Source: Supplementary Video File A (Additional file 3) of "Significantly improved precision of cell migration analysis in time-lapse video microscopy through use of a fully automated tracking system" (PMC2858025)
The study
The authors compare manual tracking of migrating cells with their own automatic program, TimeLapseAnalyzer, which finds cell centroids in each image and links them into tracks, using videos of Panc1 pancreatic cancer cells, untreated or treated with different compounds.

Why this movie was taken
It is an example of the program's output on untreated Panc1 cells. The cells are unstained and filmed by differential interference contrast (grey). All colours are drawn by the software, not fluorescence: coloured spots mark the cell tracks; a green flashing spot marks an event scored as a cell division; a red flashing spot marks a lost track or a cell leaving the field. The last frame is an overview with all tracks drawn on it. Single panel; the number at top left appears to be the frame number. The paper's recordings were taken every 15 min; originals were 1024 × 1344 pixels at 1.5 µm per pixel, so this reduced copy is about 4.5 µm per pixel if uncropped. No scale bar.

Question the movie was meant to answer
How do individual untreated cells move and divide over time, and how well does the automatic tracking follow them?

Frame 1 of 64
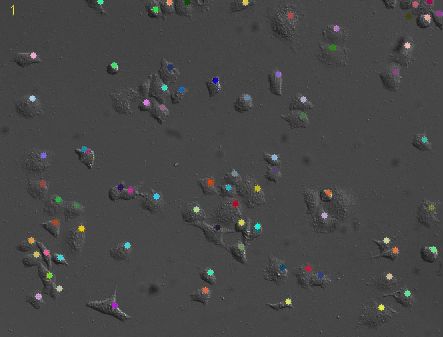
Panc1 cells come from a human pancreatic ductal carcinoma, and here they crawl and divide on a flat culture surface without any drug. In crawling cells generally, actin polymerisation pushes a lamellipodium forward, integrin adhesions grip the substrate, and myosin II pulls the rear along. Panc1 keeps some epithelial cell-cell adhesion alongside mesenchymal traits, so cells can move alone or in loose, changing groups. To divide, an adherent cell usually rounds up, loosens its adhesions, splits and respreads. The movie will follow how each cell combines movement and division, over about 16 hours if frames are 15 minutes apart.

At the start, the population is sparse, with plenty of open surface for migration. The cells differ widely in shape: some lie broad, thin and granular, others are spindle-shaped or polarised, and one isolated cell near the lower edge stretches out several pointed processes. In the central group, cells touch or reach one another through thin extensions, possibly retraction fibres or protrusions. A few are compact and round, including one wedged between flat neighbours; these may be entering mitosis or merely weakly attached, which one frame cannot settle. Most cells carry a tracking mark, but a few flat, low-contrast ones do not, so the tracks already miss part of the population.

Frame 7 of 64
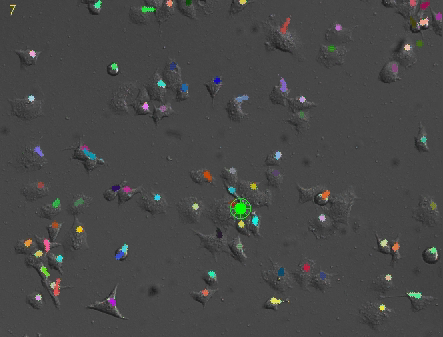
Over about 90 minutes, two cells complete division. One at mid-left pulls in its edges and rounds up by frames 2-3, becomes two-lobed at frame 4, blebs at frame 5, and by frame 7 has become two cells sending out pointed protrusions. In the upper-right corner, a cell that was already round splits at frame 3 into two compact daughters. Underneath, a contractile actomyosin cortex probably rounds the cell and pinches it in two, then adhesions re-form. Neither split is flagged: the mid-left cell already carried two tracks, and in the corner a mark lying beside the round cell moves onto the second daughter. A flat cell below the mid-left pair has also rounded up and stayed compact, probably entering mitosis, though it too carries two tracks.

The flagged divisions are less convincing: the latest sits among overlapping, stretched cells in the central group, with no clear rounding beforehand.

Most other cells reshape more than they travel. The central cell withdraws most of its long processes by frame 3, probably through myosin contraction, but keeps its bridge to the cell below. The wedged cell and two isolated round cells remain undivided, making weak attachment or delayed mitosis plausible.

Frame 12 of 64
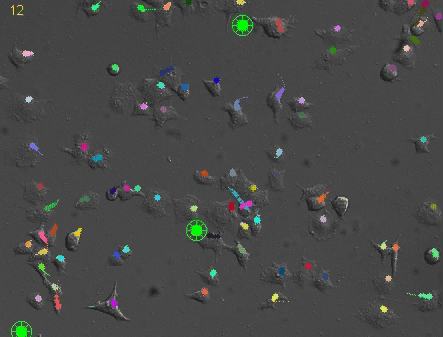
The population keeps entering and leaving mitosis. The cell at lower left that had rounded up by frame 7 has become two, already separating at frame 8, so the earlier suspicion of mitosis was right. The daughters from the earlier mid-left division have meanwhile flattened into separate granular cells, probably rebuilding their adhesions within about an hour.

Spread cells at three sites now pull in their margins: one in the left group and an untracked one right of centre within two or three frames, and one at upper right more gradually from about frame 9. The fast retractions suit mitotic rounding, probably by cortical myosin tension and adhesion loss, but none has split yet. The wedged cell instead spreads without visibly dividing, favouring weak attachment. Two isolated round cells remain undivided after nearly three hours, unusually long for normal mitosis (in HeLa, a median of 52 minutes to anaphase, PMC3180452).

The new division flags mostly sit on cell edges or nearly bare surface, without rounding beforehand, so protrusions are probably being counted as daughters. The central flagged pair's tracks converge, perhaps both marking one elongated cell.

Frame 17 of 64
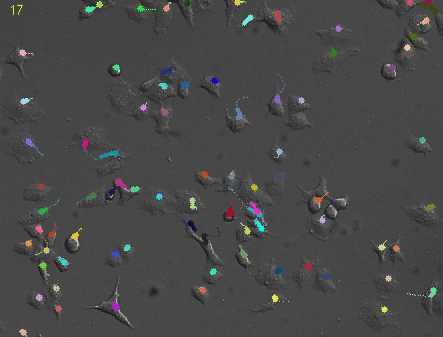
The untracked cell right of centre completes a division, confirming the earlier suspicion of mitosis. It is fully round at frames 13-14, already two blebbing bodies at frame 15, and a pair of compact daughters at frame 16; by frame 17 one daughter is already flattening. Blebbing here probably reflects cortical actomyosin contraction during cytokinesis. Without a track, this clear division goes unscored.

At the lower right edge, one of the two long-round cells abruptly loses its smooth outline at frame 13, breaks into at least two irregular bodies and leaves the field by frame 15, where its loss is flagged. Late cytokinesis or death with blebbing could explain this. The other, at upper left, remains unchanged after about four hours.

A broad, flat cell in the central group collapses into a compact sphere by frame 14, opening a gap beside its neighbours. This is probably adhesion loss, perhaps at mitotic entry, but it has not split, nor has the rounded cell in the left group after about an hour.

Just below the central group, a broad cell loses its bridge to a neighbour and stretches into a spindle, probably remodelling adhesions as it polarises. Two tracks from the frame 12 division flag now lie along this single cell, supporting a false division.

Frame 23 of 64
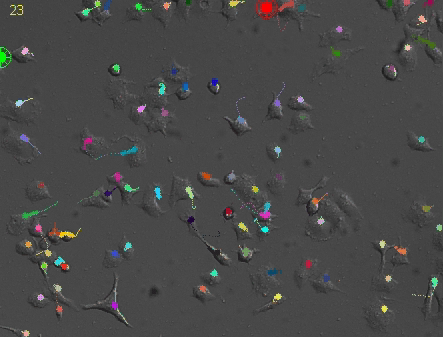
Two more divisions finish in the left group. The large rounded cell, still smooth at frame 18, bursts into vigorous blebbing at frame 19 and resolves by frames 22-23 into what appear to be two bodies, one pressed against its neighbours. The blebs probably form where a contractile cortex detaches from the membrane during cytokinesis. It goes unflagged. Just below it, a smaller cell rounds up by frame 19 and becomes a compact pair by frame 21; the frame 20 flag here is the first that matches a convincing division.

The daughters right of centre spread into broad, thin cells by about frame 20, probably by rebuilding adhesions, but remain untracked. A polarised cell in the upper middle rounds up only at frame 23, possibly entering mitosis. The central sphere is still undivided after over two hours, so arrest or weak attachment becomes plausible.

The flags at the field's side edges lack visible rounding or splitting; at least the right-hand one probably marks a cell entering.

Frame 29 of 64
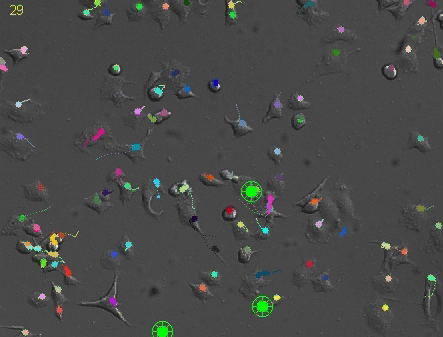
Mitotic rounding now starts at several separate sites. In the upper-left group one flat cell becomes a sphere by frame 28, and its neighbour below withdraws its processes at frames 27-28 and is a compact, elongated body at frame 29. A cell right of the polarised upper-middle cell also rounds by frame 29, as does one at the right edge. These are probably entering mitosis through cortical tension and loss of adhesion. The lower upper-left cell was flagged at frame 25 and the upper-middle neighbour at frame 26, both before rounding.

At the top of the central group, a small round cell becomes two-lobed at frame 25 and stretches out by frame 29, probably an unflagged division with respreading daughters. To its left, a tall flat cell rounds by frame 26 and turns irregular at frame 29, suggesting cytokinesis is beginning.

The long spindle cell shifts its bulk from its lower to its upper end, leaving a thin tail. This suggests reversed polarity, with myosin contraction emptying the old front. One of its two tracks stays on that tail.

The small upper-middle cell that rounded at frame 23 is still a smooth sphere, and the isolated round cell at upper left remains undivided after seven hours.

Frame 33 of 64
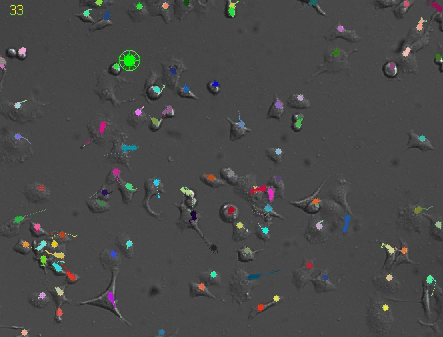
Mitosis now runs to completion at three separate sites. The sphere right of the polarised upper-middle cell becomes two-lobed at frame 31 and a compact pair by frame 33, confirming mitotic entry. In the upper-left group, the lower compact cell is two bodies by frame 30, so its frame 25 flag came early but marked a real division. In the far upper left, a polarised cell withdraws its processes and becomes two round bodies by frame 32, within about 45 minutes; only one daughter is tracked, and no flag appears.

Left of the central group, the irregular cell resolves into two small round lobes pressed onto the spindle-shaped neighbour. This is probably cytokinesis, though fragmentation remains possible. The sphere in the upper-left group has not split after an hour.

The central sphere, undivided after nearly five hours, swells to about a third wider and turns pale and granular. Neither mitotic arrest nor weak attachment predicts this, so it may be dying: necrotic cells elsewhere swell before their membrane gives way (PMC10657445).

The new flag lies beside an unchanged round cell. One frame 29 flag, near the lower edge, has left two tracks on a single elongated cell, suggesting another false division.

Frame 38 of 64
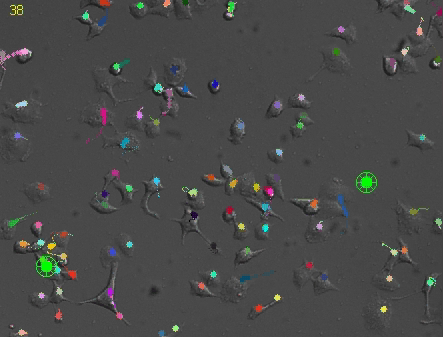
Cell division now resolves several earlier uncertainties. The sphere in the upper-left group elongates at frame 35 and is two bodies at frame 36, about two hours after rounding, so it was in mitosis. No flag appears; a neighbour's track stretches onto one daughter instead. At the top edge, a cell that had drawn in and rounded splits into two compact bodies at frame 38. In the far upper left, the two daughters move back together and overlap by frame 38, so they can pass for one cell.

The central sphere stays swollen through frame 34, then abruptly shrinks at frame 35 to a small, irregular body touching its neighbour. Swelling followed by sudden collapse suggests membrane rupture in a dying cell, though no death marker is present.

Left of the central group, the small lobes flatten into two overlapping pale bodies, which supports cytokinesis over fragmentation. Right of the upper-middle cell, the daughters separate and flatten, probably rebuilding adhesions. The upper-middle cell withdraws its processes into an oval, perhaps through myosin contraction. The sphere at upper right is now oblong, still undivided.

The central frame 35 flag fits two small cells separating, probably daughters recognised late; another flag leaves a new track on the three-armed cell's process tip.

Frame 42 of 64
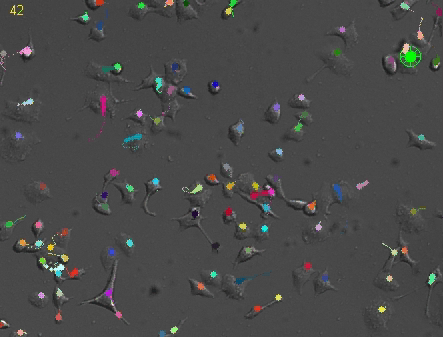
Migration and respreading dominate this hour, and no convincing new division appears. Right of the central group, the broad flat cell draws its lower margin into a narrow, curved tail, probably because myosin contracts the body faster than the rear adhesions release. Beside it, a pointed cell lying against the wedged round cell touches the long extension of a central-group cell at frame 39, and the contact persists.

One daughter right of the upper-middle cell broadens by frame 40, consistent with rebuilding adhesions. In the far upper left, one overlapping daughter spreads out a thin pointed process while its sister stays round. The upper-middle cell regains pointed ends, so its oval stage was probably a temporary contraction. The upper-right oblong cell still has not divided. One isolated round cell remains unchanged after about ten hours, and the small upper-middle sphere after nearly five.

The collapsed central body scarcely changes shape or place while its neighbours keep remodelling, which fits a dead cell.

The right-hand frame 38 flag leaves a track just beyond a thin cell margin, so it marks no visible division. The frame 42 flag sits on a flat cell without visible rounding. The frame 41 loss at the right edge fits a cell leaving or becoming too faint to detect.

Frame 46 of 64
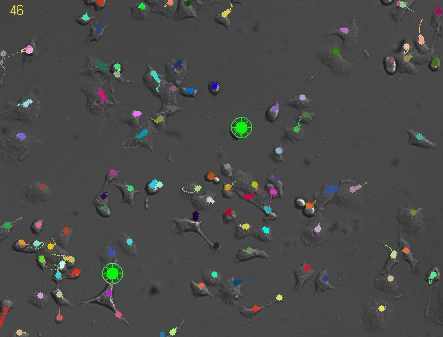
Rounding dominates this hour. Near the left of the central group, the cell with the curved tail gathers into a sphere by frame 44, its tail thinning and shortening behind it. Higher up, the pointed oval upper-middle cell also rounds by frame 45. Both are probably entering mitosis through cortical tension and adhesion loss, but neither visibly splits; their flags at frames 43 and 46 come at or soon after rounding, and the second hides its cell.

Right of the central group, the pointed cell lets go of its neighbour's extension and becomes a ball at frame 44, beside the wedged round cell. The touching pair is therefore two earlier neighbours, not new daughters. At the top of the central group, a compact cell gains a small round partner at frame 44, perhaps through unflagged division, though a large bleb is possible.

Left of the central group, two broad granular cells now lie where the small lobes had been, so the frame 44 flag there probably recognises a real division late. The other frame 44 flag sits beside the unchanged isolated round cell and looks false, as does the frame 46 flag on the three-armed cell's arm.

A broad flat daughter of the mid-left division draws in its margin and becomes triangular, suggesting polarisation. The frame 38 right-hand track now sits on a thin, flat cell body.

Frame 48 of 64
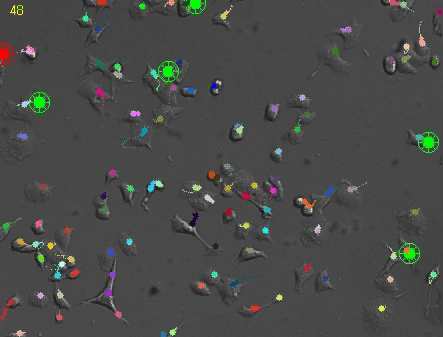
Several rounded cells change shape at once, some probably entering cytokinesis. The upper-middle cell hidden by the frame 46 flag is a sphere at frame 47 and an elongated body carrying two tracks at frame 48. It may be starting to divide, so that flag looks premature but plausible. Above and to its left, the small round cell, a smooth sphere for about six hours, pushes out a large lobe at frame 47 and is a compact two-lobed body at frame 48, from cortical contraction in either delayed cytokinesis or strong blebbing.

At the top of the central group, the small partner persists for about an hour, favouring a daughter over a bleb; its flag comes only at frame 47. The tailed sphere left of this group loses its round outline, so division and respreading along the tail both remain possible.

In the far upper left, the spread daughter's process disappears and the overlapping pair becomes compact again, probably by retraction. At the top edge, a broad cell draws into a rounded body, perhaps entering mitosis, and is flagged before any split. Of five new flags at frame 48, those on the right-hand spindle and the broad flat left cell follow no visible rounding, so neither marks a division happening now.

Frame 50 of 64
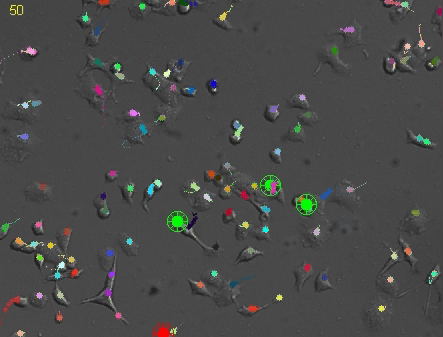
The upper-middle cell completes a division, so the frame 46 flag I called premature but plausible did anticipate a real one. Its elongated body draws out into a dumbbell at frame 49, with small bright blebs at its upper pole, and becomes two compact bodies by frame 50. Underneath, an actomyosin ring is probably constricting the middle while the poles elongate and release pressure as blebs. The small round cell above and to its left pulls in its large lobe and becomes more compact, which favours blebbing over cytokinesis. The top-edge cell is now a full sphere, as expected for mitotic entry.

Near the lower centre, an oval cell extends a pointed end, probably by protrusion and new adhesion.

Right of the central group, the touching round pair is flagged, although its members were already separate cells before they rounded, so this is probably a false division. The flag on the long-tailed cell's body is probably false too. The right-hand spindle remains one cell with two tracks, so it did not divide when flagged at frame 48.

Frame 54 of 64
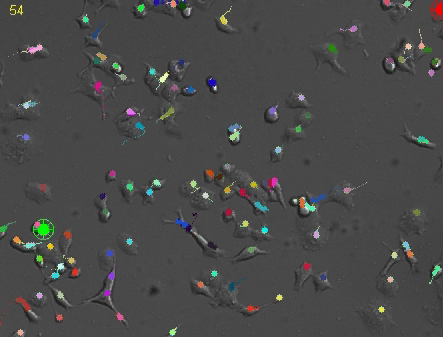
Polarity reversal and respreading dominate this hour. The long spindle near the centre thickens at its lower end while its upper end thins and branches, one branch reaching left. This reverses the shift seen around frame 29, probably as actin protrusion and myosin contraction swap ends; several tracks on this one body support a false frame 50 flag.

The top-edge sphere breaks its outline at frames 51-52, with blebs, and leaves a smaller compact body by frame 53. This is probably cytokinesis, with part of the cell hidden beyond the field. The former tailed sphere left of the central group is now two small cells with separate pointed edges, favouring division over simple respreading. The upper-middle daughters stay compact and touching an hour after splitting, so their adhesions rebuild slowly. Right of the central group, the pointed cell that had rounded now blebs, while the wedged cell beside it stays smooth.

A cell at the lower right edge loses its long, thin processes by about frame 52, probably by retraction.

The two frame 52 flags flank a small round cell at the right edge that has not split, and one leaves a track on apparently bare surface. The frame 51 flag adds a track to a flat cell that never rounded.

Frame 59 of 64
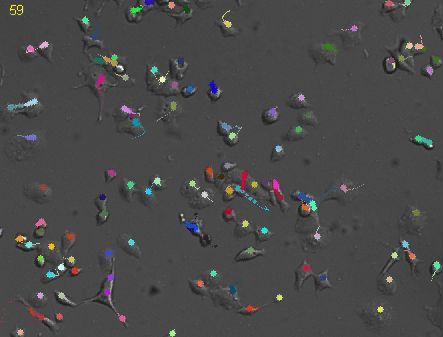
The long central spindle gives up its polarised shape. It empties its lower end by frame 56, leaving one track on nearly bare surface, and gathers at the upper end into a compact body. By frame 59 this is lobed, with small bright blebs. Myosin contraction and adhesion loss probably drive the collapse; late mitosis, non-mitotic blebbing and early cell death all remain possible.

At the right edge, the small cell that had been round for over six hours splits in two at frame 55, so the lower frame 52 flag came early but marked a real division. The right-hand spindle rounds up by frame 57 and is two-lobed at frame 59, probably dividing too.

Elsewhere cells separate and respread. The upper-middle daughters move apart and regain pointed edges about two hours after splitting. In the far upper left, the overlapping daughters of the frame 32 division flatten and pull apart into two cells. The small upper cell stops blebbing and begins to spread as one body, favouring failed or no division.

The broad flat left cell becomes two bodies, from division or overlapping neighbours. The frame 54 flag at mid-left fits a persistent compact pair. At lower left, one migrating cell draws out a long tail while a neighbouring spindle shortens. The frame 58 loss follows a cell at the left edge, probably leaving.

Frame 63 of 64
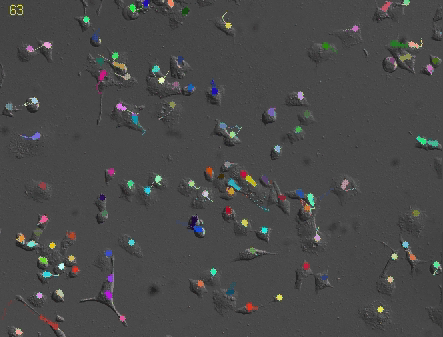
The long central spindle completes its collapse: its scattered lobes and blebs draw in by frame 61, leaving two compact, touching bodies at frame 63. This favours late mitosis driven by a contractile cortex, although fragmentation during cell death remains possible. The frame 60 loss removes a surplus track beside it.

The right-hand spindle finishes dividing: its two lobes are separate bodies by frame 62 and begin to flatten. Its flag at frame 48 came almost three hours before any lobing, so the timing was wrong.

Elsewhere cells lose polarity and round up. The shortened lower-left spindle is round by about frame 62, as is a pointed upper-left cell; both may be entering mitosis. The small upper cell does the opposite, spreading into one broad, irregular cell after hours of rounding and blebbing. Right of the central group, a cell withdraws its long processes and becomes broad and granular, suggesting adhesion remodelling.

The two bodies at far left now lie clearly apart, and the right one rounds by frame 61. If this is mitotic entry, it comes too soon for a new daughter, making overlapping neighbours likelier than division.

A frame 61 loss in the central group removes a duplicate from one spindle, but the lower-left loss leaves a small body untracked.

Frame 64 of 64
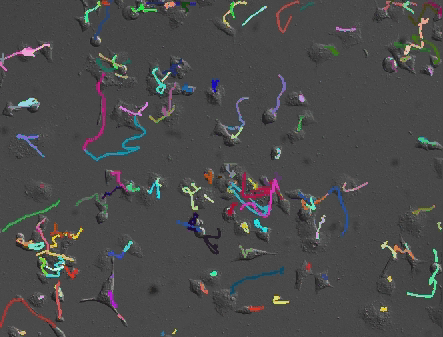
The final overview shows no new cell behaviour: it draws the tracks over the same cell picture as frame 63, so it adds accumulated movement but no elapsed time. Most tracked Panc1 cells stay within a few cell widths of where they began, along short, bent or knotted tracks, so adhesions and polarity probably turn over without a lasting direction. A few travel much farther. In the upper left, a cell's thin trailing process lies along its long track, which suggests genuine migration with slow rear release.

The upper-middle daughters' tracks fork from one longer path, fitting a mother that moved, divided, and produced daughters that have so far separated only slightly. Cells that stayed round for hours, at upper left, upper middle and upper right, leave only very short tracks of their own, consistent with weak traction.

Tracking follows well-separated cells best. In the central group, repeated, nearly parallel strokes probably reflect marks switching between cells or ends of one spindle, inflating apparent motility. Tracks ending on bare surface are departed or lost cells, or false marks, and several bodies lack tracks, so speed and division counts need manual checking.

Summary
Untreated Panc1 cells alternate between adhesive spreading and rounding, probably by remodelling actin, myosin and adhesions. Over about 15.5 hours, most stayed within a few cell widths of their starting points, changing shape and polarity more than they travelled. Some moved much farther, including both daughters of the mid-left division.

Cells divided asynchronously, and at least a dozen visibly became two. The mid-left cell rounded and split within 1.5 hours, and an upper-right corner cell by 0.75. The cell right of centre divided by about 3.75 hours and its daughters were spread by 4.75. Left-group divisions followed by 5.5 hours, several upper-field ones at about 7.25-9.25, the upper-middle one at 12.25, and right-edge ones at 13.5 and about 15. Respreading took from about one hour to several, probably as adhesions re-formed.

Rounding did not always lead to visible division. The central sphere stayed round from about 3.25 hours, swelled from about 7 to 8.25, then collapsed at 8.5 and hardly changed again, which suggests death. The long central spindle moved its bulk between ends and finally collapsed into two bodies by 15.5 hours, through late mitosis or fragmentation.

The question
The movie answers partly. Movement is fairly clear: most cells make short, winding paths and a few make long ones (frame 64). Rounding, splitting and respreading are clear in frames 2-7, 13-20 and 47-50, but overlap and unlabelled nuclei leave other divisions uncertain.

Tracking follows isolated cells well, but is weaker in groups and on elongated cells. It marks one body several times, as on the three-armed cell (frames 42 and 50), and misses some cells. Some real divisions went unflagged (frames 3, 16, 32 and 36). About 48 division flags appear, all between frames 3 and 54; many followed no rounding, and some came well before a real split (frames 25 and 48) or long after it (frames 35 and 44). Without a full manual count, I cannot give an error rate or a reliable division rate.

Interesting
First, the mid-left daughters both leave some of the longest tracks, in different directions (frames 23-64). They may share an inherited motile state. I am fairly sure of the movement, but one pair cannot show inheritance. Comparing sister and non-sister speeds across many manually checked pairs would test this.

Second, prolonged rounding ended in different ways. The central sphere became about a third wider before collapsing. The small upper cell was a smooth sphere from frame 24 to 46, blebbed until about frame 57, then spread as what looks like one cell, while a right-edge cell rounded at about frame 29 and split only at frame 55. Necrotic swelling, mitotic slippage or failed cytokinesis, and delayed mitosis could explain these in turn. The shape changes are fairly certain; the causes are not. Labelled histone with a membrane-impermeant death dye would separate them.

Third, the long central spindle carries its bulk low at frame 23 and high at frame 42, suggesting that its front and rear can exchange. I am moderately sure, because neighbours and duplicate tracks complicate identity. Imaging labelled actin, myosin and the nucleus, with local Rac activation at one end, would test this.

